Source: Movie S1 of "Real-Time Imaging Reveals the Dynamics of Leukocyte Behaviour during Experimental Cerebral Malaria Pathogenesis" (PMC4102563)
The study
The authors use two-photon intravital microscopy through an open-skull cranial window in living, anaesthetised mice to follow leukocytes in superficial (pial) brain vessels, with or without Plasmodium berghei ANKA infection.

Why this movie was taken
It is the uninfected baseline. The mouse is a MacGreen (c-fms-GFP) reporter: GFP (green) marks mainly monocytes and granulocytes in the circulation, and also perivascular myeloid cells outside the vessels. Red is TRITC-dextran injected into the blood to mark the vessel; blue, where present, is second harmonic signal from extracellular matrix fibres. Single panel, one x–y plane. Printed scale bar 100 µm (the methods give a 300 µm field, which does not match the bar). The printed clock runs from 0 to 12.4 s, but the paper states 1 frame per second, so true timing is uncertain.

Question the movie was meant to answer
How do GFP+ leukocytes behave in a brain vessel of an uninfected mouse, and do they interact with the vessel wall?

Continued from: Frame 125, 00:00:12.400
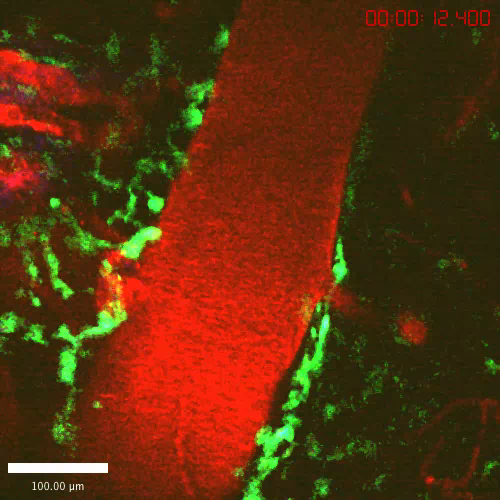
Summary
The endothelium of this pial vessel, probably a vein, let circulating GFP+ monocytes and granulocytes pass without lasting capture. The lumen held no distinct bright leukocyte at clock 0. Cells then crossed the dextran-filled plasma singly or in small groups, mostly as thin slivers, as expected when flow carries them past the scan. Several reached the vessel edge: on the side-branch patch at 1.2 and 3.8, and at the left plasma margin at 2.3 and 4.7. A long bright cell also passed about a cell's width from the lower right margin at 5.4. Each was gone one time point later. A small cluster at 6.0 was likewise gone at 6.1, when a single sliver remained elsewhere.

Perivascular GFP+ cells lined both flanks and kept their positions; their shifts fit tissue motion, and their gradual changes in brightness fit slow depth drift. A faint patch by the right side branch stayed fixed throughout.

Clocks 6.2 and 12.4 repeat clock 0: the record restarts every 62 time points. The biological record is therefore about a minute at the paper's stated rate, or 6.2 s by the printed clock. Everything after 6.1 is the same blood seen again.

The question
The movie answers this largely. In this uninfected mouse, circulating GFP+ leukocytes travelled through the vessel, and none was shown to adhere lastingly. Of 57 sightings of distinct GFP+ bodies in the plasma, 56 had nothing similar within about a cell's width or so one time point later; the exception was a sliver in the upper lumen near the left wall, followed once by a fainter trace. The fixed side-branch patch was seen almost every time, so a held cell should have been too. In an infected mouse from the same study (Movie S2), a rounded GFP+ cell within the vessel stays in place over many time points. The result agrees with reports that normal brain vessels do not support rolling or firm adherence (PMC3539661).

Touches shorter than a time point, or cells leaving the plane, would be missed. The cells lining the vessel are probably perivascular residents. The side-branch patch is probably perivascular, but an arrested leukocyte is not excluded. One plane, one vessel of unproven type and uncertain timing prevent rates or speeds; if the vessel were an artery, little adhesion would be expected anyway.

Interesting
First, the side-branch patch overlaps plasma while a thin GFP signal intermittently bridges the branch mouth. A perivascular macrophage may wrap the junction, perhaps where it can sample blood or monitor leukocyte entry. However, the patch gradually brightened while the bridge weakened, so they may be separate structures at different depths. I am moderately confident the patch is perivascular, but its function is a guess. Bright leukocyte-sized bodies also lay on or beside it at 1.2, 2.3 and 3.8, each for one time point; whether cells touch there or simply pass is open. Fast z-stacks with an endothelial label, and injected anti-CD45 to mark blood-exposed cells, would test this.

Second, GFP+ cells at the left junction overlap with dextran. The dextran signal is no stronger in these cells than beside them, so they more likely lie above or below plasma than hold leaked tracer. Confidence in uptake is low. Z-stacks before and after dextran injection, then imaging once plasma tracer clears, would distinguish these.

Third, perivascular GFP+ cells form a near-continuous row along the lower right wall, beyond a dark gap, but signal is sparse along the upper right wall. Resident macrophages may favour particular wall segments or wider perivascular space, although the tilt of the plane could produce this. Confidence is low to moderate. Three-dimensional mapping with CD206, smooth-muscle and basement-membrane labels would test it.

